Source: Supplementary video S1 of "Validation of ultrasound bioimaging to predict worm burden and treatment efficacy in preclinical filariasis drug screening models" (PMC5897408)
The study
The authors keep the parasitic nematode Brugia malayi in the peritoneal cavity of CB.17 SCID mice and Mongolian gerbils, used for drug testing. They test whether ultrasound operators can detect and roughly count adult worms in the living animal, and compare this with worms recovered by peritoneal washing at necropsy.

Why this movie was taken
This is unsure. The caption gives only the number, and the text cites videos S1 to S3 with the ultrasound figure, but the frames do not look like ultrasound. They look like a greyscale view, bright objects on dark, of a round dish or well, presumably with adult B. malayi outside the host. Worm sex, age, drug treatment, medium and imaging method are not stated for this movie. There is one panel, no fluorescent marker is mentioned, and brightness is not a reporter. The red clock runs from 00:00:00 to 00:00:11, read as about 11 s. No scale bar; many frames are repeats. Smaller bright objects are not identified.
Question the movie was meant to answer (inferred): does the worm change posture or position over these seconds, and if so how, how much and in which parts of the body?

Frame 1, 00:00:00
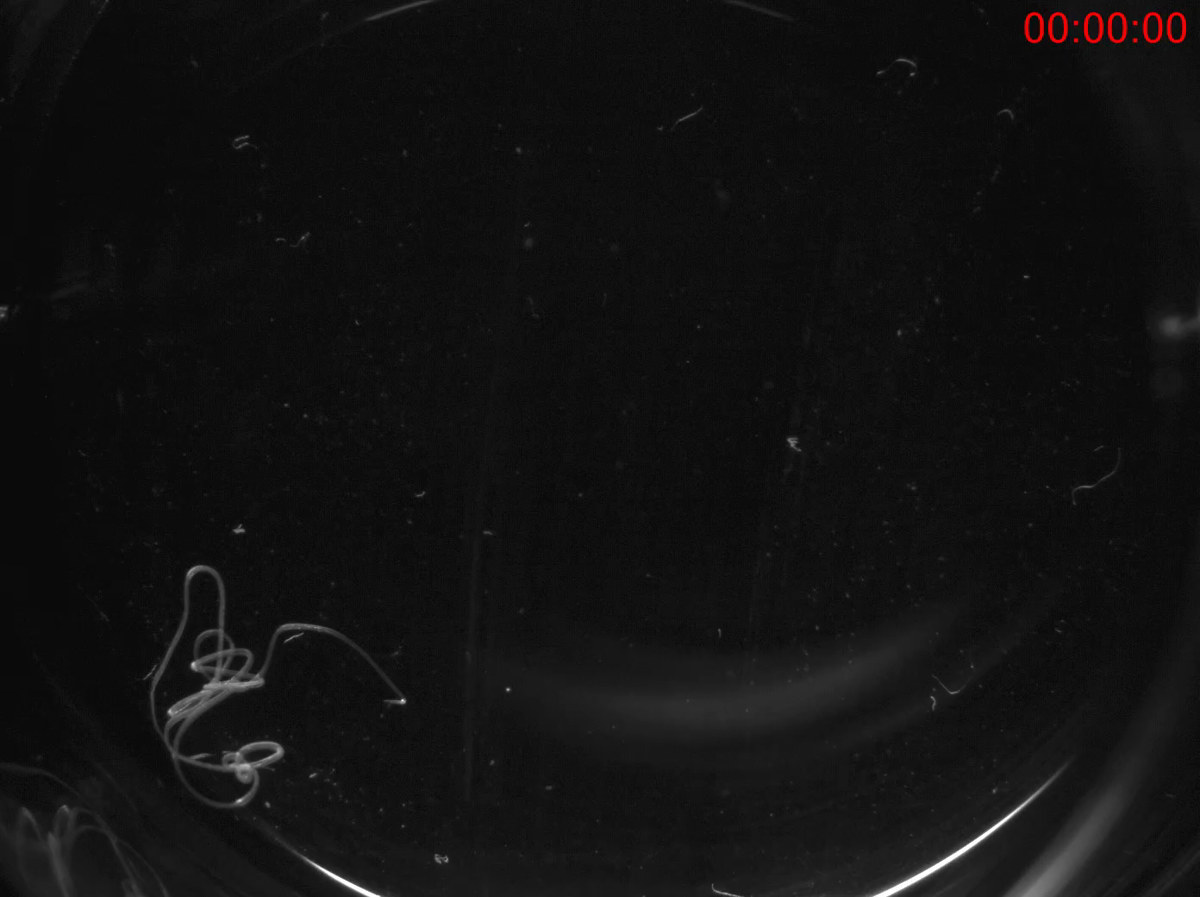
An adult filarial worm, presumably *Brugia malayi* taken from a rodent's peritoneal cavity, lies in a dish as a long, thin thread thrown into loops. In nematodes generally, the body wall has only longitudinal muscle, working against a pressurised body cavity and an elastic cuticle. In *C. elegans*, cholinergic motor neurons contract one side while GABA neurons inhibit the other (PMC8560089), so such a worm can bend, coil and straighten but cannot squeeze itself thin. In human lymphatics, writhing of the related *Wuchereria* gives the "filaria dance sign" on ultrasound (PMC1079913), and whole-worm motility is a readout in drug tests on adult *B. malayi* (PMC6779273). The movie can show whether these muscles are active, and where along the body.

The worm now holds very uneven curvature. Its middle is folded into a crossing tangle, with one long hairpin loop reaching out of it. One stretch extends away in a smooth arc to a sharply bent, bright tip, and near the wall of the dish another part is wound into small, tight coils. Two strands seem to lead into those coils, which favours a tightly wound mid-body region over a male's coiled tail, but sex and head end cannot be settled here, and a second intertwined worm is possible. Such tight bends suggest muscle tone, although a still frame cannot separate active contraction from a passive resting shape.

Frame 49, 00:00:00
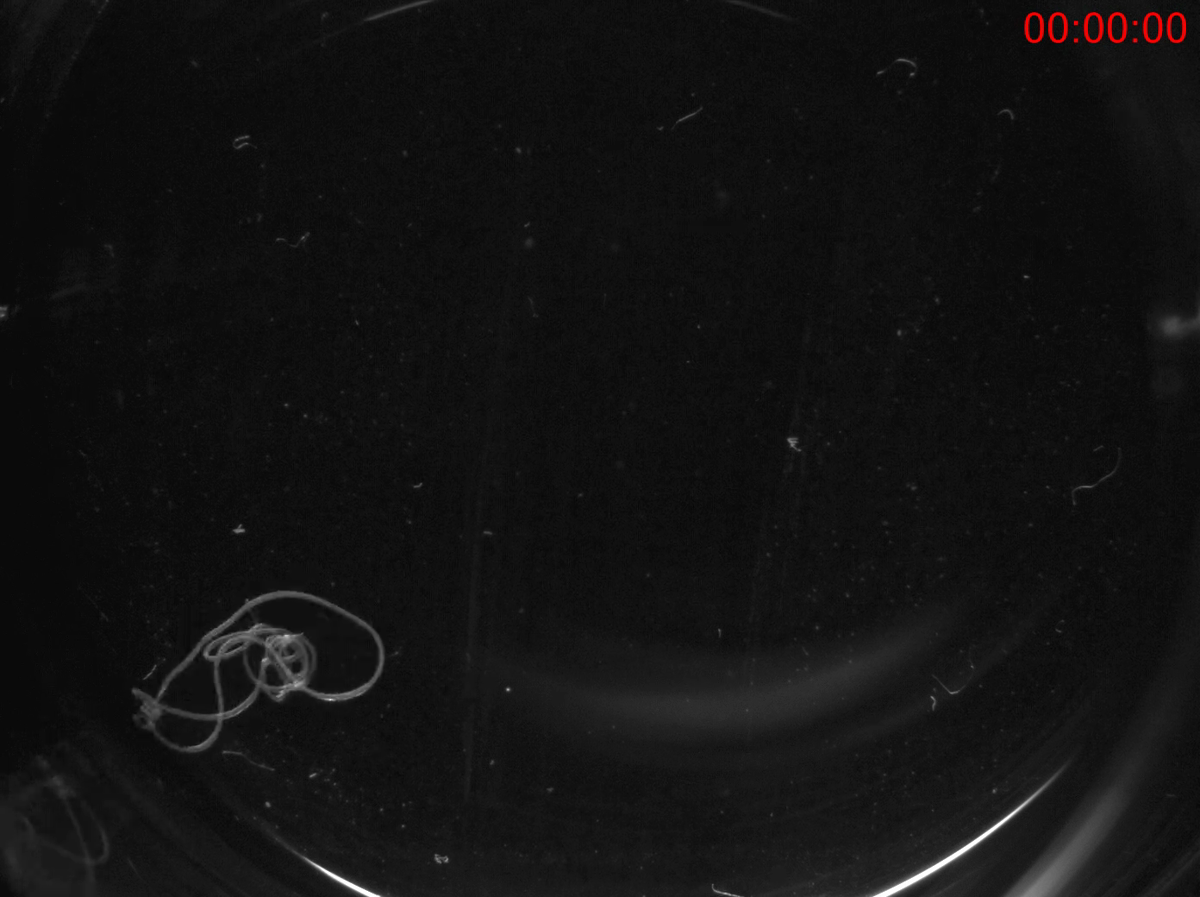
The worm is alive and its body-wall muscle is strongly active: it rebuilds almost its whole posture within about half a second. Nearby particles stay put while the body moves, which argues against flow or a shaken dish and settles the earlier doubt about passive shape.

The hairpin swings over and opens into a broad loop, and the outstretched end is drawn in. A slender end pokes out beyond the loop, draws back and then shows again as a small curl. Finally the middle winds into a compact, round coil while the loop widens. Different regions therefore bend and relax at the same time, probably through local shifts between excitation and inhibition of opposing muscles. The small coils near the wall stay tight even as they are carried sideways, suggesting sustained contraction there.

The worm gains little ground, perhaps because it has little to push against in open fluid. A second worm is still possible.

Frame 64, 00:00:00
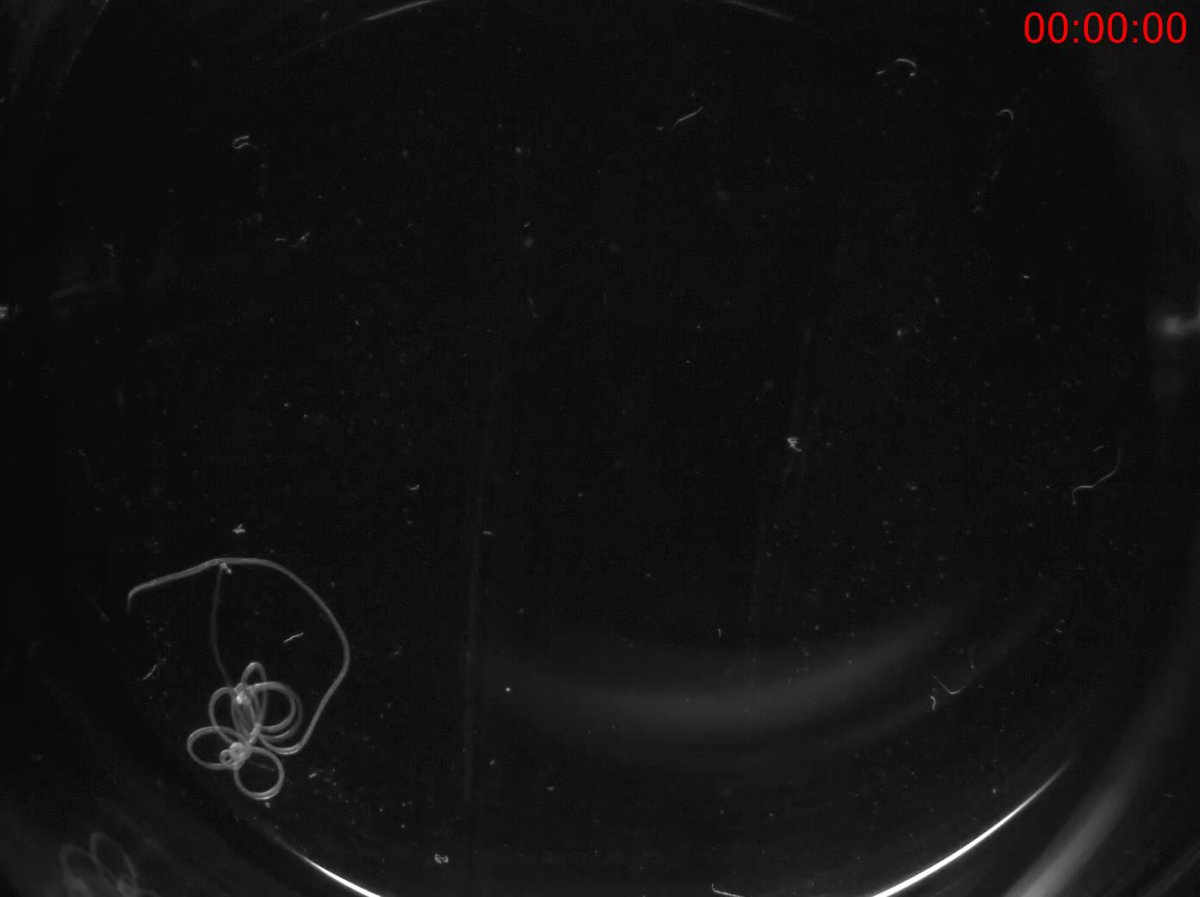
The worm turns its bending pattern over again, relaxing one region while winding another, in about 0.15 s. The compact central coil loosens and the stretch running toward the dish wall winds up, so together they form a rosette of rounded loops. The broad outer loop first dents inward, then opens as an end swings free and reaches out in a long arc with a hooked tip. Straightening there while loops persist elsewhere again points to local control of opposing muscles, with elastic recoil of the cuticle probably helping.

The tiny coils are drawn into the rosette yet stay tight, which strengthens the case for sustained contraction in that part.

A thinner strand now runs from the rosette to the arc and seems to end there in a bright tip. With the hooked tip that makes two free ends, as one worm should have, and the tiny coils look like a wound mid-body region rather than a third end. A second, slimmer worm remains possible, because overlap or depth could mislead. Only a few separate images record this interval, so bends cannot be followed as they form, and any apparent pause may just be a repeated frame.

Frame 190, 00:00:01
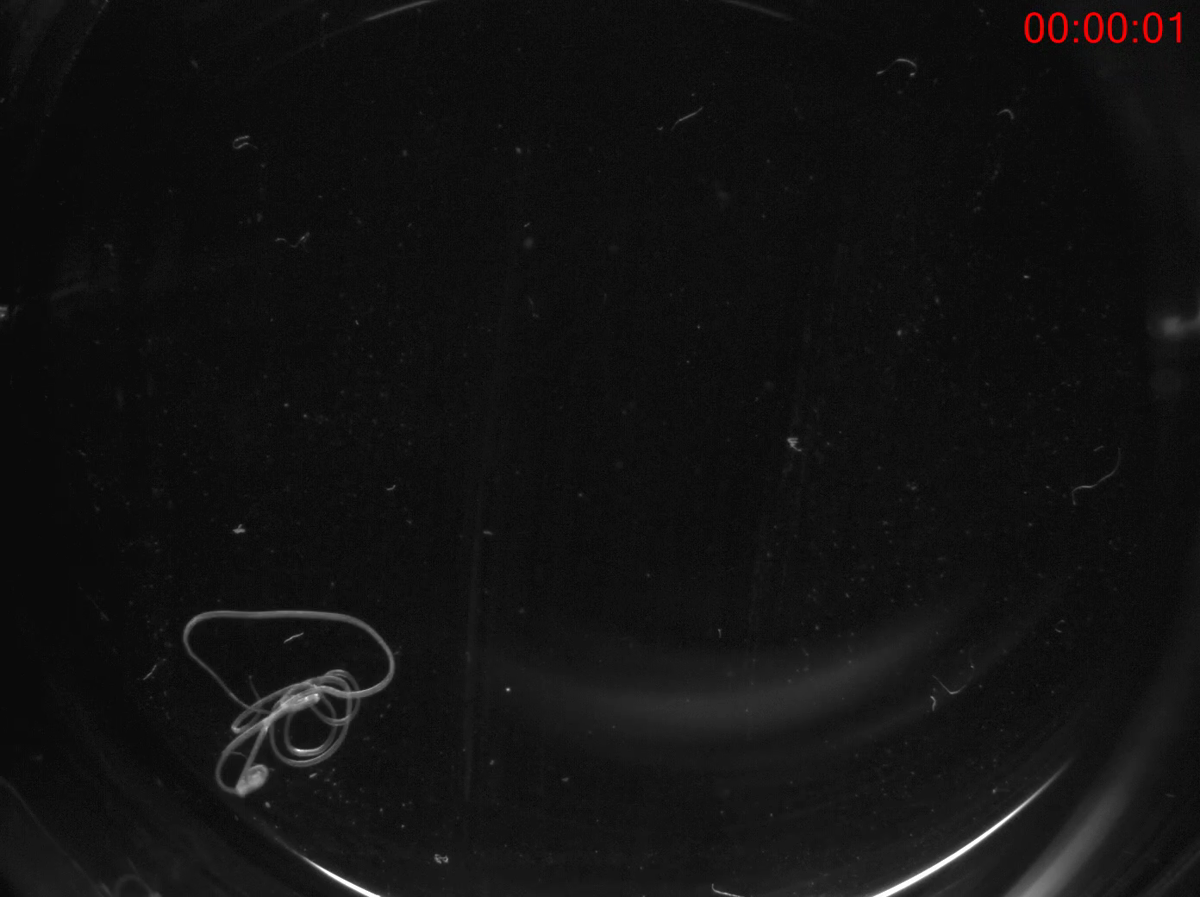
The worm now works both free ends, one of them as a fast, repeated flexor, while its middle keeps re-forming coils. In about 1.3 s, the long end curls in toward the tangle, flings out nearly straight, is drawn back, reaches out again with its tip turned outward, curls shut and finally folds into a broad loop whose tip meets the tangle. Such reversals probably need alternating contraction of opposing muscle fields, because elastic recoil could help straighten the body but would not bend it back in.

The rosette meanwhile collapses into narrow, sharply kinked folds, then winds into a round coil again, so its loops were transient. The tiny coils stay tight while being carried about, making sustained local contraction likelier still.

A second, slimmer end unfolds from the tangle on the side away from the dish wall, sweeps out across the long end until it is almost straight, then hooks and withdraws. It moves on its own schedule, so the two ends are driven separately. Two free ends and a wound mid-body fit one worm, although the crossings still prevent tracing the whole body.

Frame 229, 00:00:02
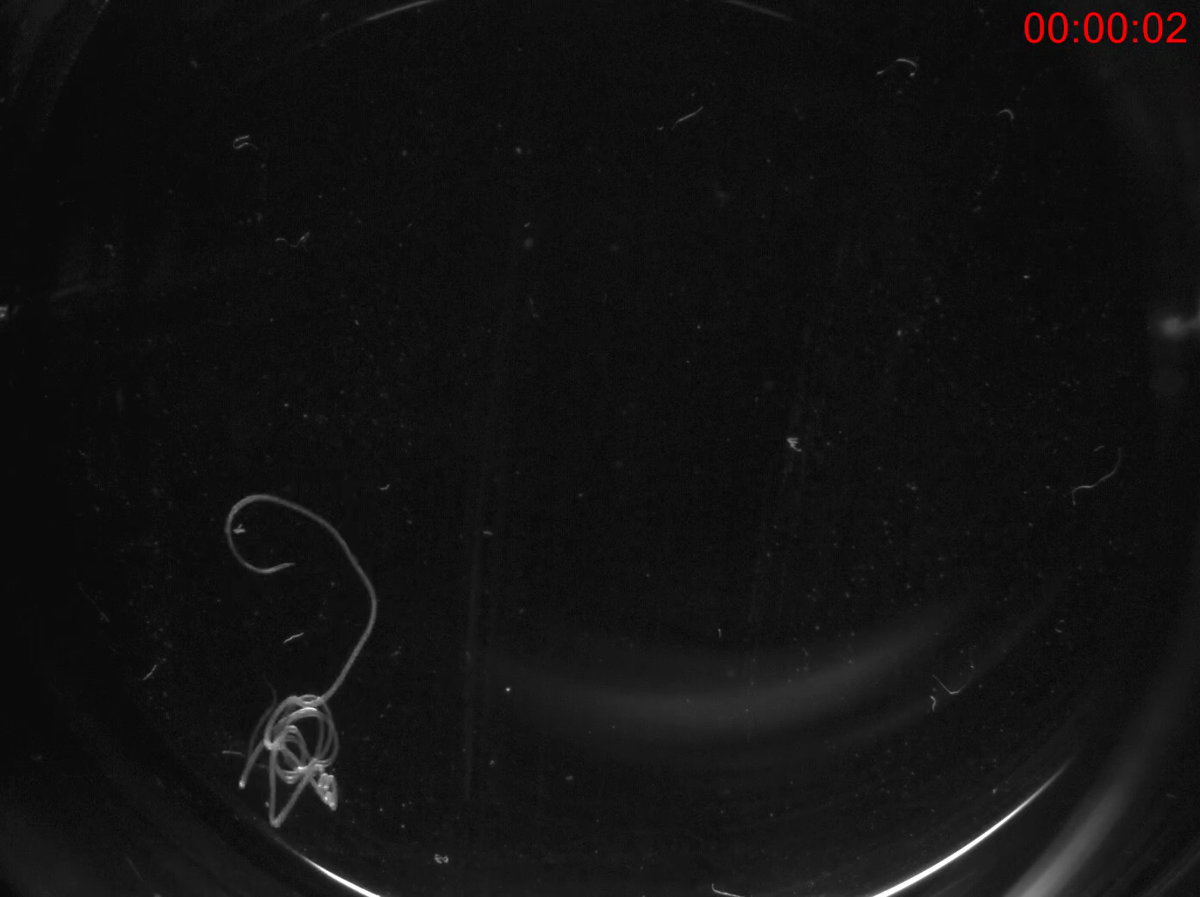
The worm frees its long end from the tangle and goes on flexing it, while the rest first stretches out and then packs into a tighter knot. The broad loop narrows and its tip lifts clear, so that contact was not a lasting entanglement. The end then curls inward, arches wide, narrows to a hairpin and finally hooks on itself, while the stretch nearer the knot straightens. Flexion and extension in neighbouring regions fit local control of opposing muscles, although no orderly wave travelling along the body can be traced.

The slimmer second end rises from the tangle, hooks against the tip of the long end and draws back into the knot. Both free ends are visible together while the tiny coils remain separate near the dish wall, and two strands lead to those coils. They are therefore probably a mid-body coil, and one worm explains what is seen, though crossings keep a second worm possible. The coils are carried around but never unwind, consistent with sustained contraction.

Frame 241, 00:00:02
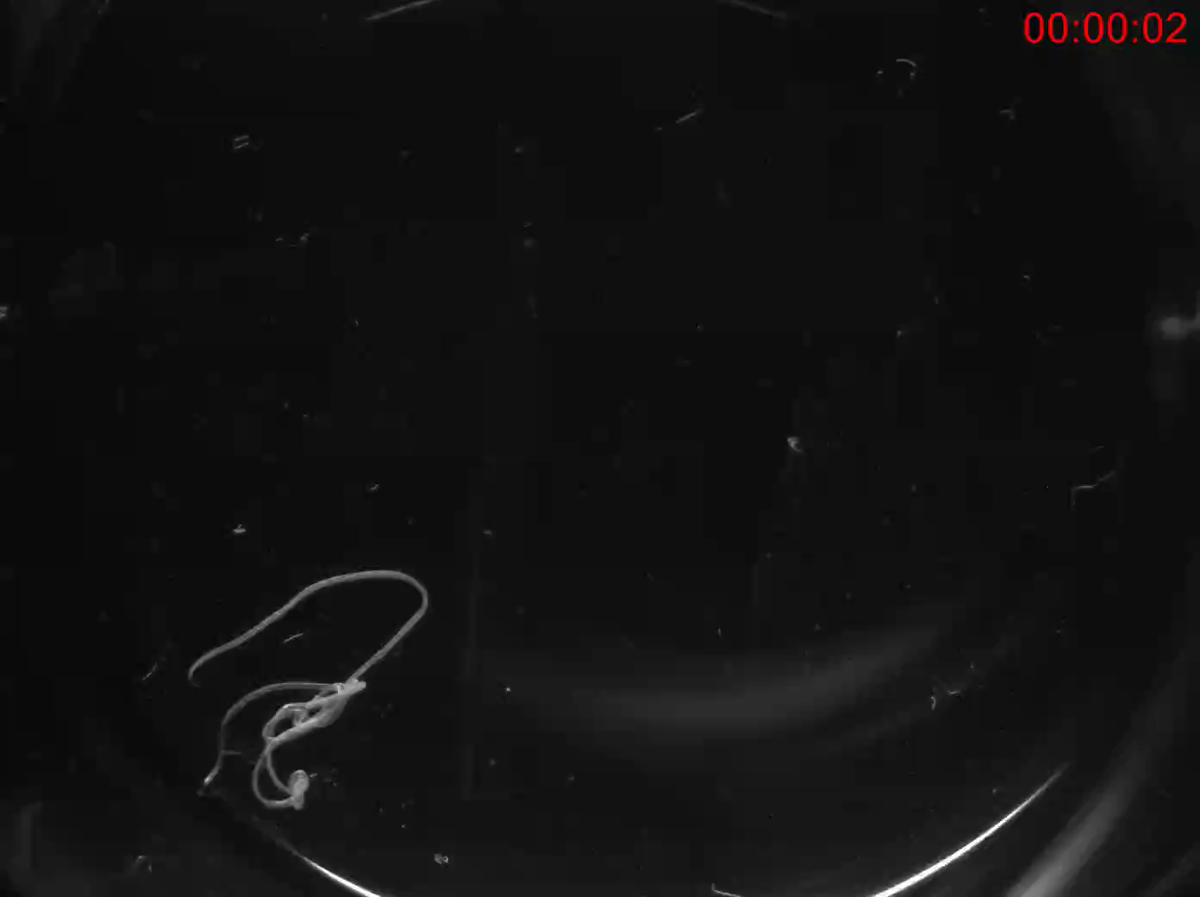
The worm shifts the main bend of its long end: the curl near the tip straightens, leaving only a small hook, while the stretch nearer the knot folds into a hairpin, so the end now lies back over the tangle. Flexor activity has probably moved from one region to the next, but the posture changes in a single recorded step, so a travelling bend cannot be told from one relaxing as another forms.

The knot also loosens, its rounded loops drawn out into a narrow, twisted bundle. The second free end reaches from it in an arc toward the dish wall, so the tangle is temporary and its strands can still slide past each other.

The tiny coils stay tight, and two strands clearly run into them. They are therefore probably a mid-body coil, rather than a male's tail, although a place where two worms hold together would look similar. With two free ends in view, one worm is the simpler reading.

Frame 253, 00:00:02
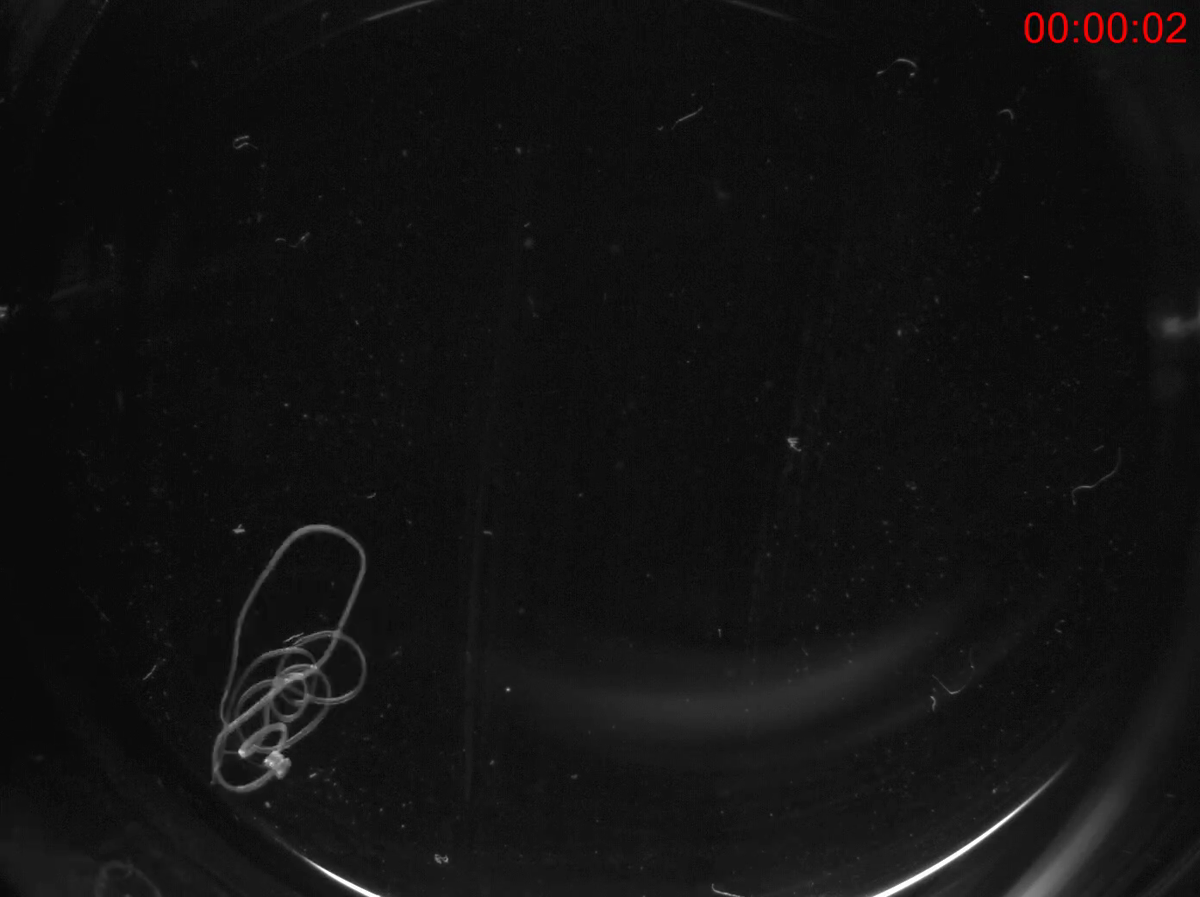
The worm passes a strong bend along its long end and then releases it, while the knot behind it packs tight and springs open. The end first curls inward as a broad hook. That curve sharpens into a fold pointing the tip at the tangle, then disappears as the end straightens into a tall, narrow loop reaching down beside the knot. Bending-side muscle probably contracts hard and then relaxes, with opposing muscle and cuticle recoil helping to straighten the body.

The knot meanwhile draws in most of the second free end and the tiny coils, then relaxes into wide, overlapping loops. Opening this fast fits strands held together by their own bending rather than truly knotted, and nearby particles stay put, so flow is not doing it.

The tiny coils re-emerge still wound, having moved with the body, and a strand leaves them on either side, as expected of a tightly wound mid-body region. The crossings still hide part of the path, so the number of worms is not proven, but one is enough.

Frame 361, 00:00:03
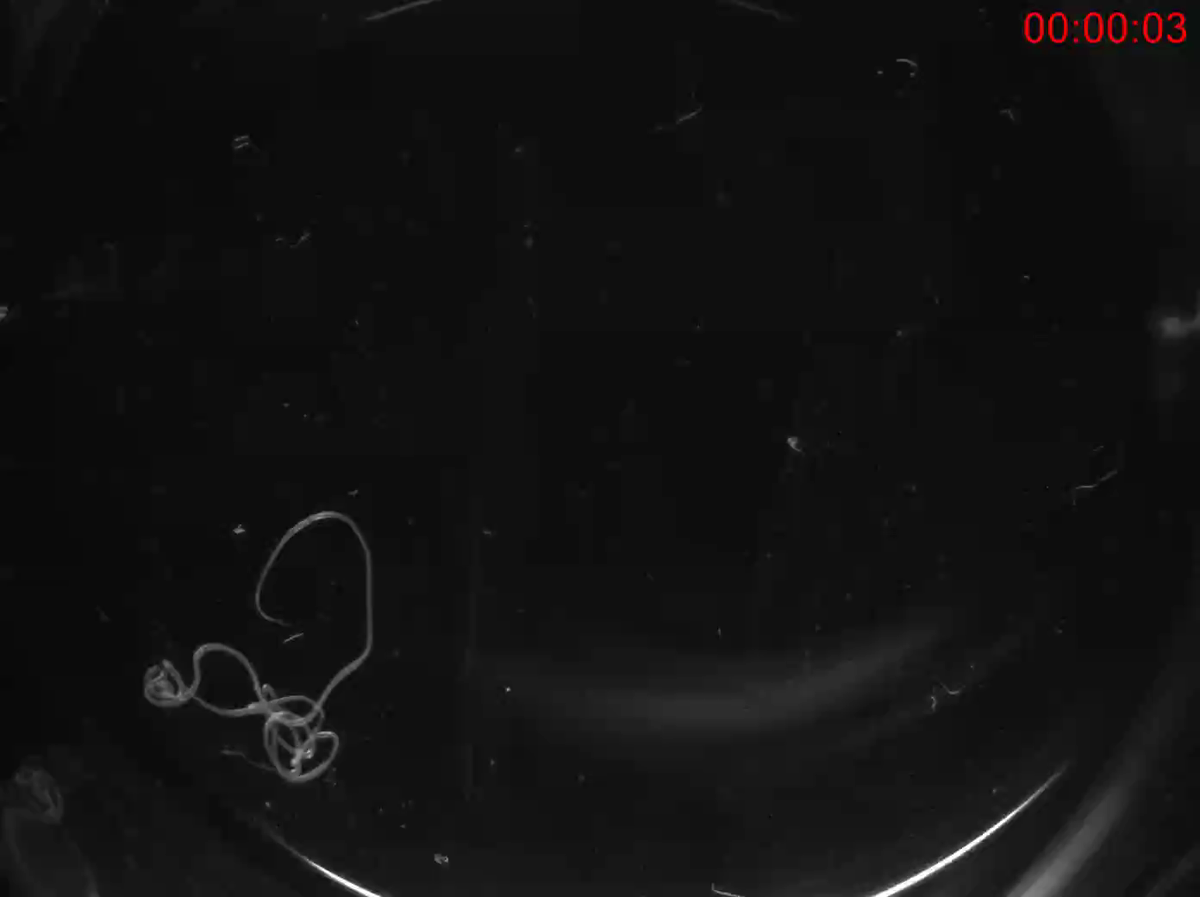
The worm curls and re-extends its long end again and again rather than sending one bend along it. In about one second, the end hooks inward, reaches out almost straight, hooks in again, extends, folds its tip back the opposite way, straightens, closes into a loop, opens to a wide arch and finally curls inward once more. The outward fold suggests that muscle on the other side near the tip can take over, since recoil alone would not carry the tip past straight, although rolling of the body could look alike. Bends appear and fade between images about 0.05 s apart, so no wave along the body can be traced. In other work, adult *B. malayi* movements were described as often irregular and chaotic, unlike the regular waves of *C. elegans* (PMC11161659).

The slimmer second end sweeps independently, curling, straightening, meeting the tip of the long end and then withdrawing.

The knot meanwhile tightens, spreads and separates into a rosette and a smaller ball, which moves away toward the dish wall. Larger turns of that ball surround the tiny coils, which stay tight inside it. Two strands link ball and rosette, so the ball is probably a wound mid-body region, and two free ends fit one worm.

